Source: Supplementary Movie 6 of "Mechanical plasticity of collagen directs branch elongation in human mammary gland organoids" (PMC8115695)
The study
The authors grow branched organoids from single primary human basal mammary epithelial cells in floating collagen type I gels, and study the mechanical interplay between growing branches and the surrounding collagen using live imaging, drugs, laser cuts and rheology.

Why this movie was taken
It is the laser ablation experiment. A pulsed UV laser (355 nm) is used to cut the collagen matrix close to the tip of a branch, in front of it; the branch itself is not the target. The view is a single greyscale panel that appears to be bright field, with no fluorescent marker. One branch lies horizontally, entering from the right, with its free end towards the left; the surrounding grey area is collagen gel. No drug is mentioned. The exact moment of the cut is not stated. The printed clock runs from 0 to 22 s over 45 frames, about 0.5 s apart (the supplement says 1 s). Scale bar 25 µm.

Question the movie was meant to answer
What, if anything, happens to the branch and the surrounding matrix when the collagen near the tip is cut?

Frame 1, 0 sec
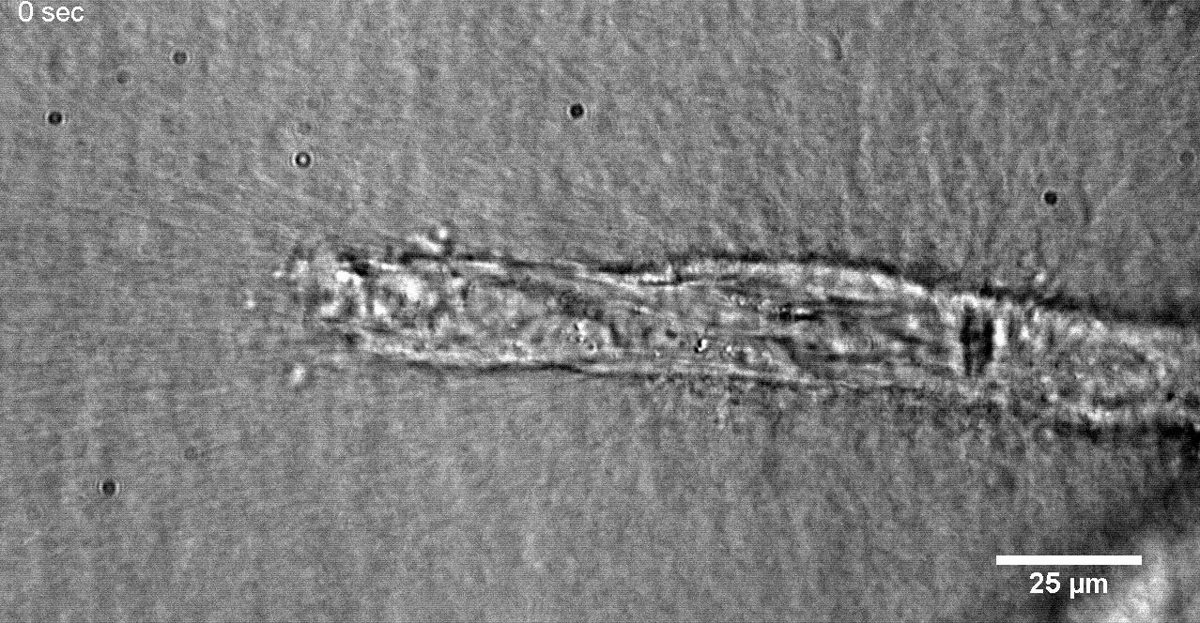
This is a multicellular branch of a mammary organoid, built by human basal epithelial cells that invade a collagen I gel. In such branches, cells at the front typically grip fibrils through integrins and pull on them with actomyosin, while cell-cell junctions carry that force back along the branch. Collagen I fibrils align and stiffen under tension and can also be rearranged permanently by cell traction (PMC5635002), so a pulling branch may store elastic stress in the gel or leave lasting structure behind. Cutting the matrix ahead of the tip tests this: if gel and branch are pulling on each other, both should recoil away from the cut within seconds, too fast for growth or migration to explain. If the branch mainly pushes, the tip should instead advance when the resistance is removed.

At time zero the branch is intact, about 20 µm wide, with cell outlines stretched along its axis, as expected of elongated cells. The tip cells have an irregular front with small protrusions or blebs reaching into the gel. Faint striations fan out ahead of the tip, probably collagen drawn into alignment by traction, though a still image cannot show present tension. No cut is visible in the gel, so this serves as the reference state. Scattered round particles are also in view, but a still image cannot tell whether they are held in the collagen, so the fibrous texture itself is the safer marker of gel displacement.

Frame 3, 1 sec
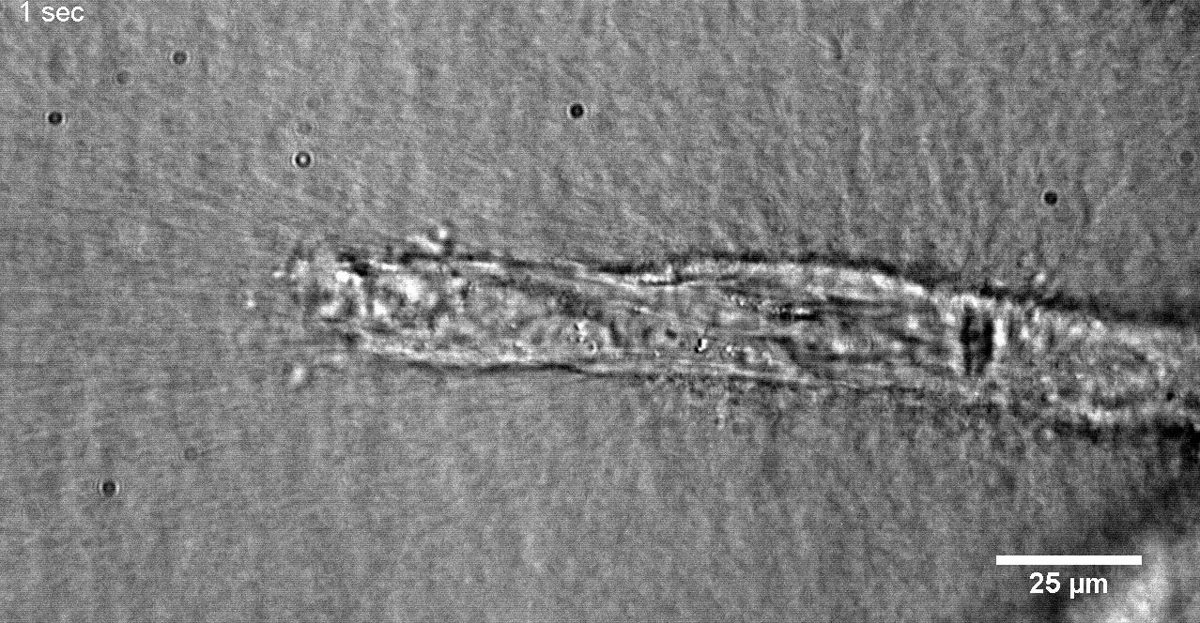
The branch and the gel hold still over this first second, so pulling by the cells and resistance from the collagen appear balanced on this timescale. The tip, its small protrusions, the branch flanks and the fibrous texture of the gel all keep their positions, and no gap has opened in the collagen ahead. Either the cut has not yet been made or it has had no visible effect. Stillness does not mean the gel is slack: a stretched matrix in balance with contracting cells would look just as quiet, and growth or migration would be too slow to see here. This gives a stable baseline, so any later sudden displacement is unlikely to be drift.

Further back in the branch, a dark bar about 12 µm long lies across the axis and is also unchanged. Its size and shape would fit the metaphase plate of a dividing cell, but without a DNA marker this is a guess.

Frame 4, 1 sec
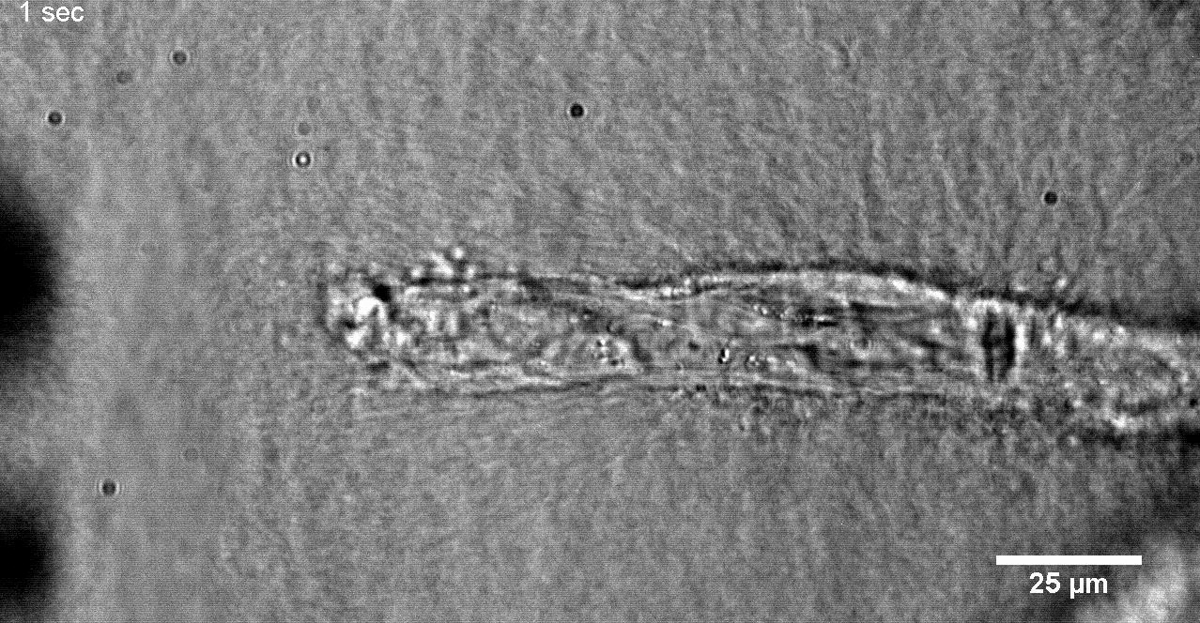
The branch springs back from the cut, as expected if the collagen ahead of it was under tension. Within about half a second the tip retreats roughly 4 µm and swings sideways by nearly 5 µm, and the dark bar over 100 µm behind it retreats almost 4 µm with little swing, so the branch moves back with only about half a micrometre of shortening. The collagen ahead has lost its fibrous texture across a smooth band tens of micrometres wide, probably the opened cut, and its near edge lies close to the tip. The retreat is centred on the branch: near the tip, collagen 10 to 25 µm off either flank retreats only about 1 µm, whereas alongside the bar the gel is dragged back by 2 to 4 µm. The branch therefore seems to act as the main cable, handing its load to the gel along its length. The sideways swing is different, because gel on both flanks shares it.

This is too fast for migration and fits elastic release, and the tip does not advance as a purely pushing branch should. The dark rounded shapes at the far side of the band may be laser-made bubbles whose expansion could push the gel. Yet collagen facing one of them, away from the tip, retreats only about 1 µm, which weakens that idea. The round particles stay fixed while the gel moves, so they are probably not embedded in it, and the view itself has not shifted.

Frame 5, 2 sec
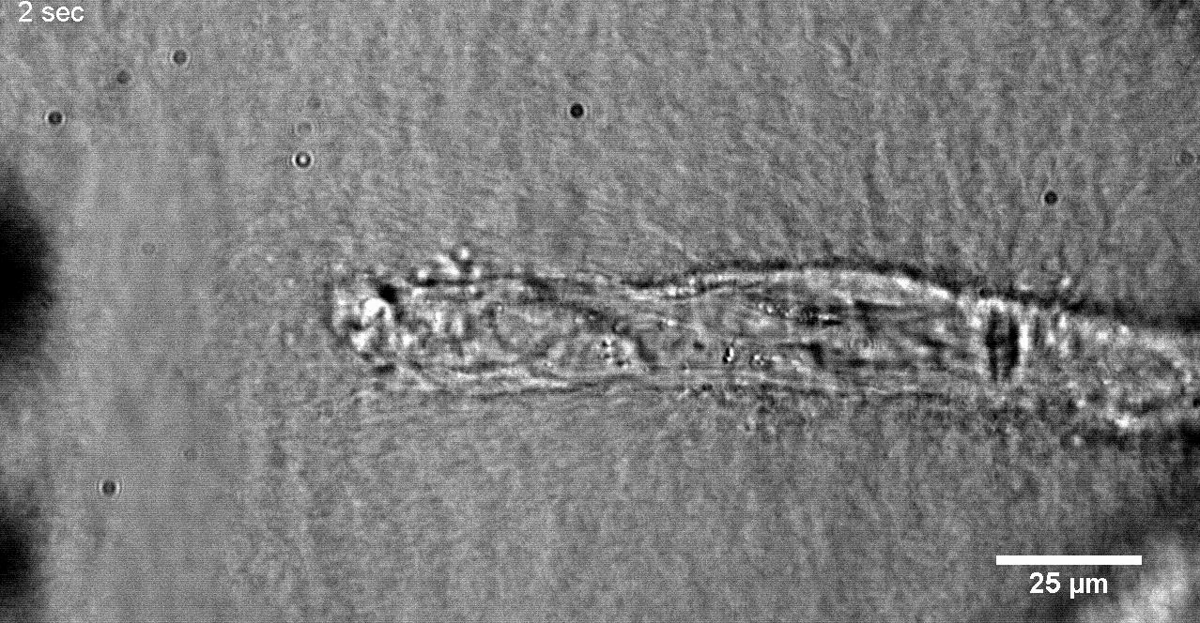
The branch keeps recoiling but far more slowly, the decaying relaxation expected when a stretched viscoelastic network loses its anchorage. The tip retreats about 1 µm more and the dark bar about 0.7 µm, against roughly 4 µm each in the previous step, and the sideways swing almost stops. The branch is still carried back largely as a unit, with only a few tenths of a micrometre of shortening between these points. The collagen between cut and tip moves the same way by 1-1.6 µm, so this strip of gel travels with the tip cells, probably still held by their adhesions and by its own fibres. The fast phase is probably elastic release, and the slow one drag from fluid moving through the gel and rearranging fibres; active cell contraction could add a little.

The dark shapes beyond the cut shrink or draw back while the branch continues away. This weakens the idea that bubble expansion is pushing the gel now, though it does not rule out an initial push. The branch shows no rebound so far.

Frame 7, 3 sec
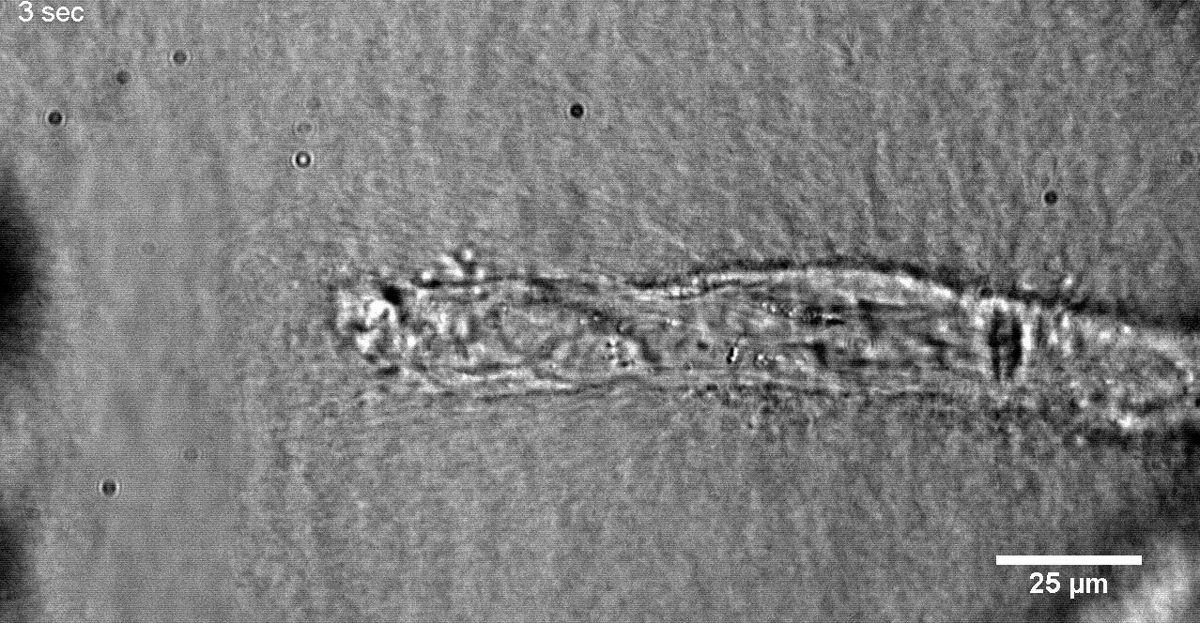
The branch is still creeping back and slowing, as expected if most of the elastic recoil is over and a viscous or poroelastic relaxation remains. Over about a second the tip retreats about 0.7 µm and the dark bar farther back about 0.5 µm, less than in the previous step although the time is twice as long. The branch keeps its outline and internal cell arrangement, so it is mostly being carried rather than visibly rounding up or contracting.

The collagen strip in front of the tip also shifts about 0.8 µm toward the branch, so cells and matrix remain mechanically coupled. Across the gap, the collagen now coming into view creeps about 0.7 µm in the opposite direction, so the two faces of the cut are separating and the gap widens from both sides. That is what a gel stretched across the cut line would do. The dark shapes draw back faster, by 2-3 µm. If they are bubbles they are shrinking, so their expansion cannot be driving the branch's continued retreat, although their collapse could help draw the far gel away. With no rebound yet, release of tension remains the better explanation.

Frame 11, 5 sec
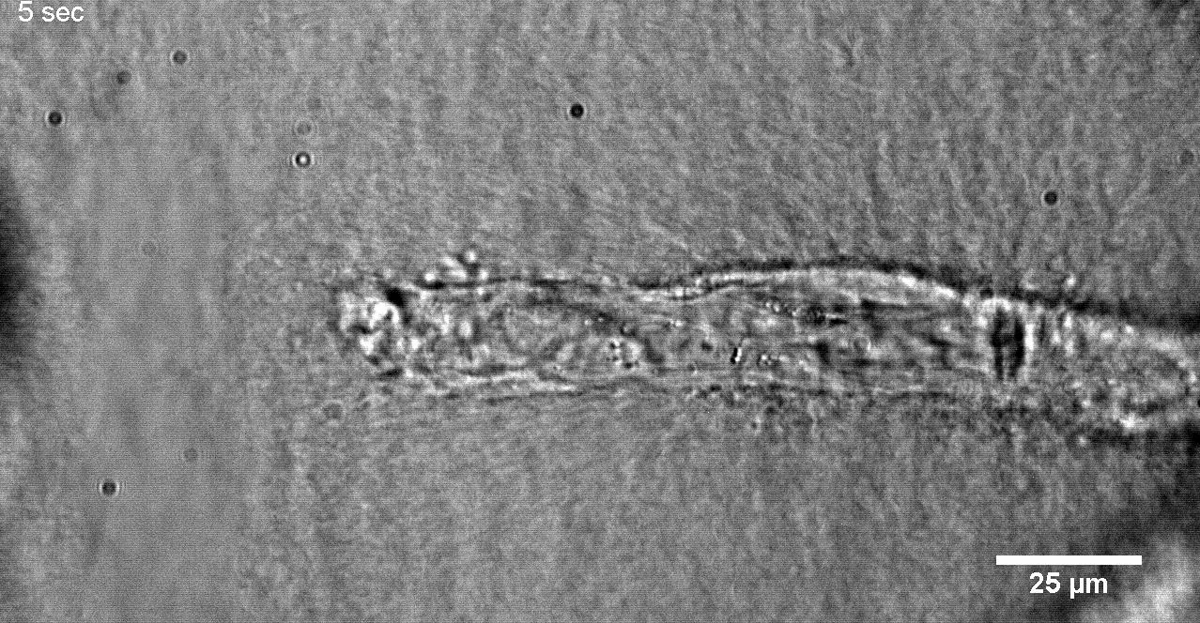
The branch and the collagen still attached to it are settling toward a new mechanical balance, with the recoil now only a slow creep. Over about two seconds the tip and the dark bar each move back roughly 0.5 µm, and the collagen just ahead of the tip follows by a similar amount. At about 0.3 µm per second, this is less than half the tip's previous speed. Such a fading tail fits fluid redistribution and fibre rearrangement in the gel. Sustained active contraction is not needed to explain it, and the cells show no obvious shortening or rounding.

The collagen on the far side of the gap recoils the other way by about 0.7 µm, so both faces of the cut are still drawing apart, as expected if tension had crossed the cut line. The dark shapes there withdraw another 2-3 µm, probably as bubbles shrink, yet the branch does not return. A purely elastic push from bubbles should reverse as they collapse, so the persistent displacement favours released tension. Because collagen can deform permanently, a lasting dent from an initial push is not fully excluded.

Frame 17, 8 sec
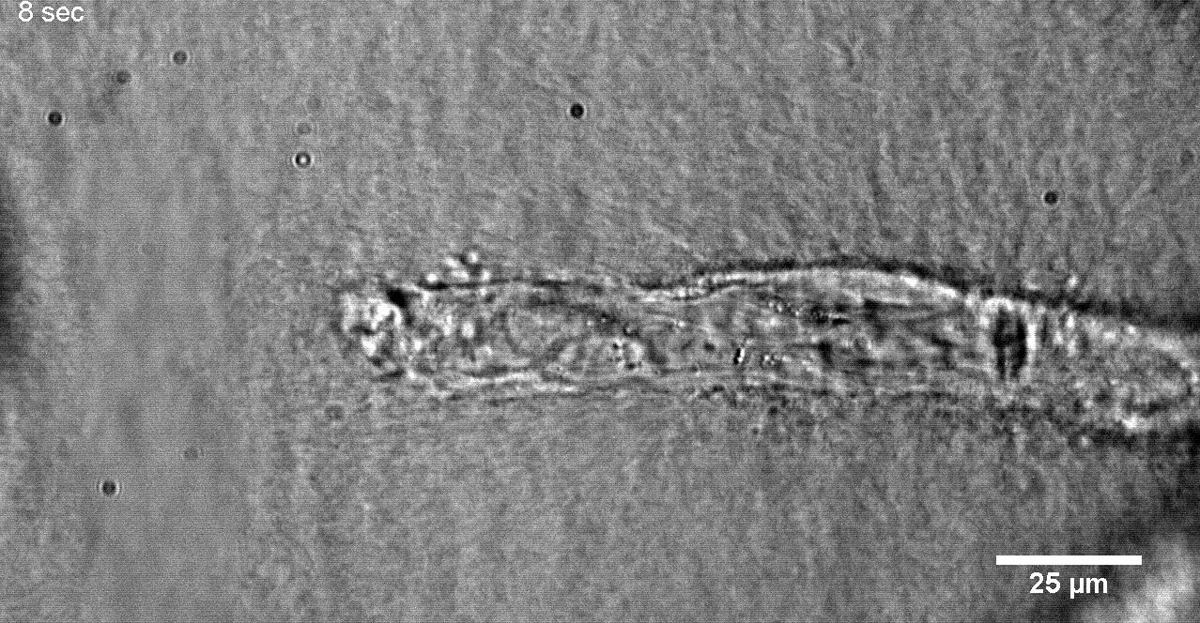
The branch and its attached collagen are close to a new mechanical balance. Over about three seconds the tip, the dark bar and the gel ahead of the tip each creep only about 0.4 µm farther from the cut. That is roughly 0.1 µm per second, less than half the previous rate. Because these points still move together, the cells have not visibly let go of the matrix or shortened. Fluid flow and fibre slippage in the gel probably account for this fading tail.

The gap stays smooth and widens by about 1 µm, mostly because the collagen on its far side recoils the other way by about 0.7 µm. The far gel has no branch running through it in view, and it now moves faster than the branch, so its relaxation seems to have a longer timescale. The dark shapes beyond it withdraw only 1-2 µm more, so they too are slowing, while the branch shows no rebound. This strengthens the case for released tension, but near-stillness at the new position does not mean the cells have stopped contracting: they may now be pulling against the remaining side and rear anchorage.

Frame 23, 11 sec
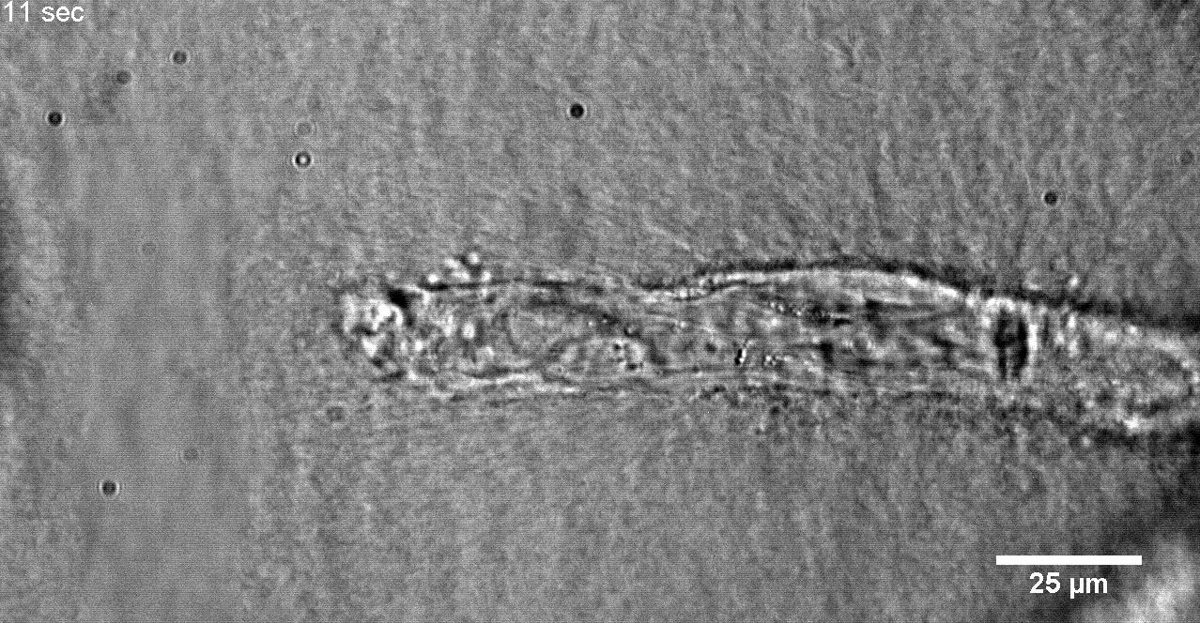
The branch and its attached collagen are now close to a new mechanical balance, with only the end of the slow tail left. Over these three seconds the tip, the dark bar and the collagen facing the tip creep back by about 0.2 µm each, and the tip still drifts sideways by a similar amount. The recoil has therefore decayed to less than 0.1 µm per second within about ten seconds, leaving the tip roughly 7 µm behind its starting position. Remaining tension is probably borne by collagen along the flanks and by the rear of the branch.

The collagen beyond the gap is less settled and recoils another 0.4 µm or so away from the branch, so the gap still widens. The dark shapes there keep fading and withdrawing, but the branch neither rebounds nor advances into the space, which again fits lost tension better than a reversible bubble push. The cells keep their outlines and arrangement, with no visible sign of injury or detachment. Any rebuilding of adhesions or force by the cells would probably take minutes, so its absence here says little about their activity.

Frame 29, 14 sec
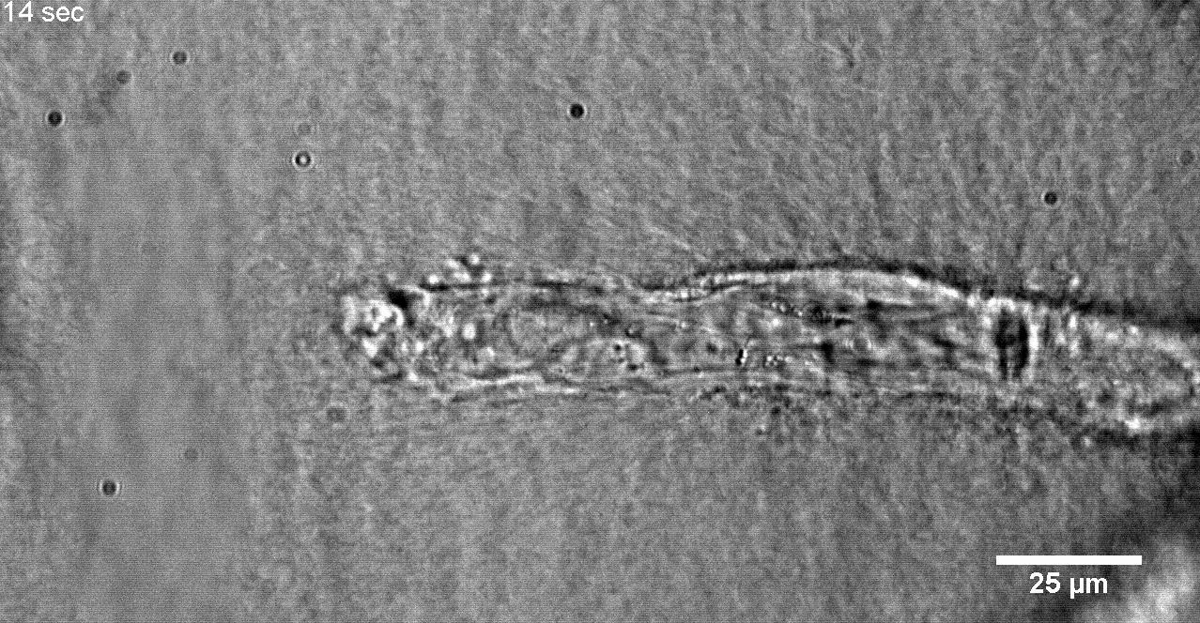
The branch and its attached collagen are almost at rest in their new mechanical balance. Over these three seconds the tip and the dark bar still move by between 0.1 and 0.2 µm, so the slow viscous or poroelastic tail is fading but has not quite run out. The cells keep their outlines, and any contraction they sustain must be nearly balanced by the remaining anchorage along the flanks and rear.

The dark shapes beyond the cut have almost faded from view, as dissolving bubbles would, and fibrous collagen shows on the far side. That far collagen keeps recoiling from the branch by about 0.4 µm, several times the tip's own retreat, so the two sides of the cut relax at different speeds. The branch does not return as the dark shapes go, which further argues against a reversible push, though not against a permanent dent.

The gap stays open at roughly 30 µm, several times the tip's retreat. The rest of its width probably reflects collagen destroyed by the laser plus recoil of the far side, so gap width alone would overestimate the tension released on the branch.

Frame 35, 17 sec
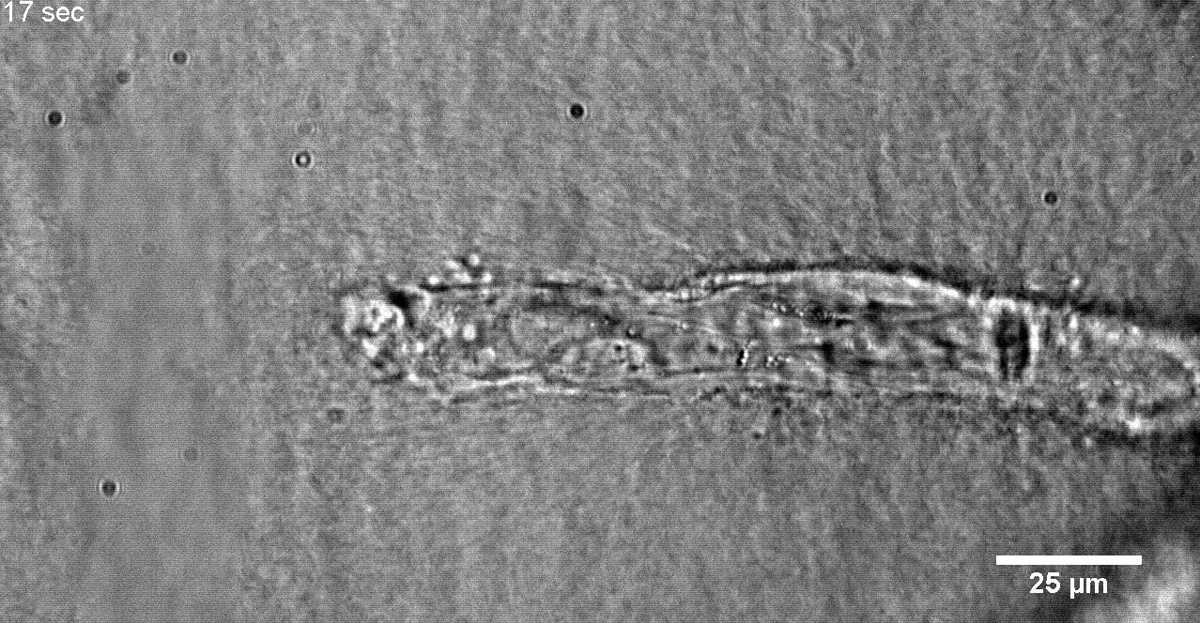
The branch and its attached collagen are practically at rest: the tip no longer retreats, and only about 0.1 µm of creep remains, as a slight sideways drift at the tip and a slight retreat of the dark bar over these three seconds. The cells keep their outlines, and the small blebs at the front look unchanged, so there is no visible sign of delayed injury or of a new advance into the gap.

The gap remains about 30 µm wide and without visible fibres, but it is not static, because the collagen on its far side still recoils by about 0.3 µm. The dark shapes there have now all but gone, yet the far gel keeps moving and the branch has not returned, so neither motion now seems to depend on them. For the branch, this plateau fits a network that has lost its forward anchorage and is held by its flanks and rear. It cannot show how much tension remains there, which would need a second cut or a contractility inhibitor to test.

